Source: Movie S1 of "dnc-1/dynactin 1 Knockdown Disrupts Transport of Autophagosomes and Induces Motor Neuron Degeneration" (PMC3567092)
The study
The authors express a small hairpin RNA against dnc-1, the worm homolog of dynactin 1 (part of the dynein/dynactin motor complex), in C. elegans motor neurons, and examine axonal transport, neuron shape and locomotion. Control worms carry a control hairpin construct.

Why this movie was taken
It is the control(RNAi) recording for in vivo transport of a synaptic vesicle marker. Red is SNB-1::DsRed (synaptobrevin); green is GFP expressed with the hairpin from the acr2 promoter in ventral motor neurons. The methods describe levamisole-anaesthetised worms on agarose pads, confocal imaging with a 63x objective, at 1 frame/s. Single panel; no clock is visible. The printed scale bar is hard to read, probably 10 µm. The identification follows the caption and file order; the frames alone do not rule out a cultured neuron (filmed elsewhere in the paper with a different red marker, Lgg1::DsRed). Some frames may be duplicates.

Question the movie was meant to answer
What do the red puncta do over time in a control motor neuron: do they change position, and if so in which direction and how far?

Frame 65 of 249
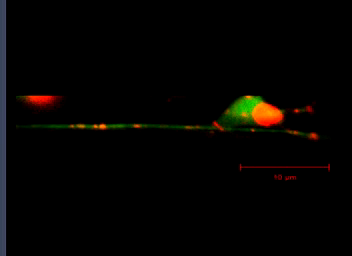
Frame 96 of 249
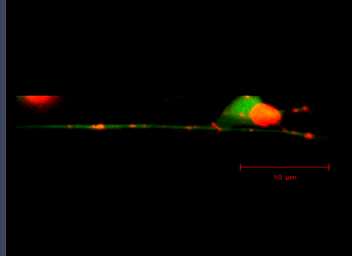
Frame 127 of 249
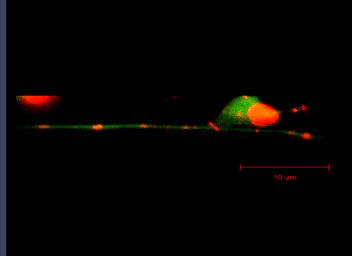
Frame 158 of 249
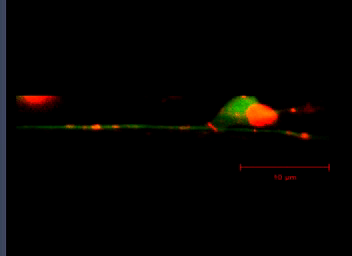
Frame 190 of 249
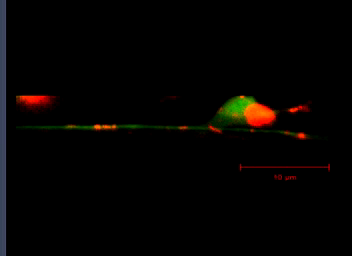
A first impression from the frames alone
The SNB-1 rod at the soma neck reorients in two bouts separated by a long freeze. Seen: the structure is compact at 36, lies along the neurite at 43, swings across the neck by 57, then keeps almost the same length and tilt until about 170. It flattens by 177-190, curves up along the soma flank at 198-205, stands nearly upright at 212, and leans back across the neck by 226-248. A rod about 1.5 µm long that turns through a large angle without travelling along the neurite is not ordinary axonal transport. It looks poorer in GFP than the neurite puncta, which appear mixed, and its tips pass beyond the GFP-filled cytoplasm. Inference: it could be a flexible endosomal or secretory tubule pivoting on one attachment, a membrane collar round the neck seen edge-on, or a process of a neighbouring cell crossing the neck. The freeze between bouts suggests episodic release of an anchored end, not steady diffusion.

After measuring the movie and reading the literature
Rod-shaped structure at the neuron's neck repeatedly turns
In one recording of a control worm's motor neuron, a single red-labelled rod a little over a micrometre long at the neck of the cell body holds still for about a minute between two large turns that the cell body does not share, but which compartment or cell it belongs to is not known.

This is one object in one cell. What it is and what turns it could not be tested: that needs a z-stack, membrane and organelle markers and a motor perturbation, none of which these files contain.

What is seen is firm. After removing duplicate frames about 120 distinct images remain, probably one per second. A red rod, tip-to-tip about 1.2-1.3 um in its still phases, is present from frame 1, below the neurite at about 15 degrees. It becomes compact at 35-37, lies along the neurite at 42-44 and crosses the neck by 54. It then holds 140 +/- 3 degrees for 53 images. A small step follows at 169-171. Between 192 and 206 it turns about 120 degrees and bends, flips back 53 degrees in one image, and drifts towards its former tilt by 248. The GFP-filled soma flank changes by only 6 degrees over the movie, so the cell is not turning with it.

Several results limit the interpretation. Both ends move in the second swing, 1.19 and 1.76 um, so release of one anchored end does not fit. Projected length varies from 0.95 to 1.49 um in that swing, which a single plane cannot resolve into bending, tilt or real change. The rod does not exclude GFP: the same pixels are as dim without it. In frames 1-33, 45% of it lies outside visible GFP, so it may not be inside this neuron; shared drift of 10-12 px for the other bodies does not settle this.

The most likely reading, at about 0.45, is an elongated SNB-1 carrier or lysosome-related tubule held and reoriented in the neck. Tubular SNB-1-type carriers near worm somas are known, and turns during pauses are known in cultured cells. A red-filled organelle of the hypodermis is the main rival, at about 0.30. Exchange of puncta through focus, especially at 35-37, is possible.

The same scan of all six movies found this rod and no other turn above 45 degrees in 14 further elongated tracks. The only other SNB-1 movie lacks a comparable neck, so repetition at this site is not testable. The source paper's Fig 6 reduces such movies to kymographs along the cord and does not mention it in the passages read. What is left as new beyond PMC5716593 is a single sighting of hold-and-turn behaviour, useful as a lead.

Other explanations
(1) Object in a neighbouring cell, such as a red-filled hypodermal organelle or red-only process: 0.30. FOR: frames 1-33 outside GFP; red-only bodies in the field; red tags persist in worm lysosomes and hypodermal lysosomes can be tubular; hypodermis engulfs neuronal extrusions. AGAINST: later positions project over the neck. Shared drift does not help: the orange body, right punctum and top-left red body all drift left 10-12 px. A long process is unlikely as both ends look free.
(2) Several puncta, or exchange through focus: 0.12. FOR: single plane, compact phase at 35-37, varying length in the swing. AGAINST: one continuous outline in nearly all distinct images, followed without a break by the scan.
(3) Membrane collar seen edge-on: 0.05. AGAINST: lies along the neurite at 42-44 and up the flank at 198-206.
(4) Stiff or aggregated DsRed rod moved passively: 0.05. AGAINST: it bends.
(5) Soma tilt, drift, duplicates or codec: 0.03. AGAINST: flank change 6 deg, duplicates removed, steps of 27-63 deg against 2.3 deg.

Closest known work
Nearest: PMC5716593 (opened, passages read). Long tubular SNB-1/RAB-3 carriers leaving worm cell bodies, commoner in unc-16, lrk-1 and unc-101; also seen in motor neurons. Same: elongated carrier with this kind of cargo near the soma. Differs: length and transport by kymograph along the process; no freeze-and-turn behaviour in the passages read.
PMC11304332 (opened, passages): discontinuous endosome rotation in pauses and runs, cultured cells, nanorod probes, attributed to motor exchange.
PMC5638882 (opened, passages): rod-shaped cargo with quiet periods and turns during pauses, cultured cells.
PMC11081264 (opened, passages): SV-lysosome carriers near the soma; says carriers leaving the soma are tubular. No turning in passages read.
PMC10002637 (opened, beginning read): elongated autolysosomal tubules in rme-8 worm neurons.
PMC10085801 and PMC10023159, opened, passages: basis of the hypodermal rival.
Left as new: only the sight of one such rod holding and turning at a worm motor neuron's neck.

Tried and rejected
Went against my own reading: length is not constant in the second swing (0.95-1.49 um), so my earlier 'constant length' argument is withdrawn; drift is shared by the other bodies measured (10-12 px), so 'it drifts with the soma' is withdrawn as evidence that it is inside; 45% of rod pixels lie off GFP in frames 1-33; red falls 32%; none of the other 14 elongated tracks turns. 
Rejected: soma tilt, now tested on the GFP flank (6 deg); duplicates as the cause of the freeze; red-green offset; GFP exclusion by the rod; single-end pivot. 
First-stage account corrected: a rod is present from frame 1; there is a small third step at 169-171; tips beyond GFP mainly in 1-33. The tip tracker is unreliable at 33-37, so no direction is claimed for the first turn.

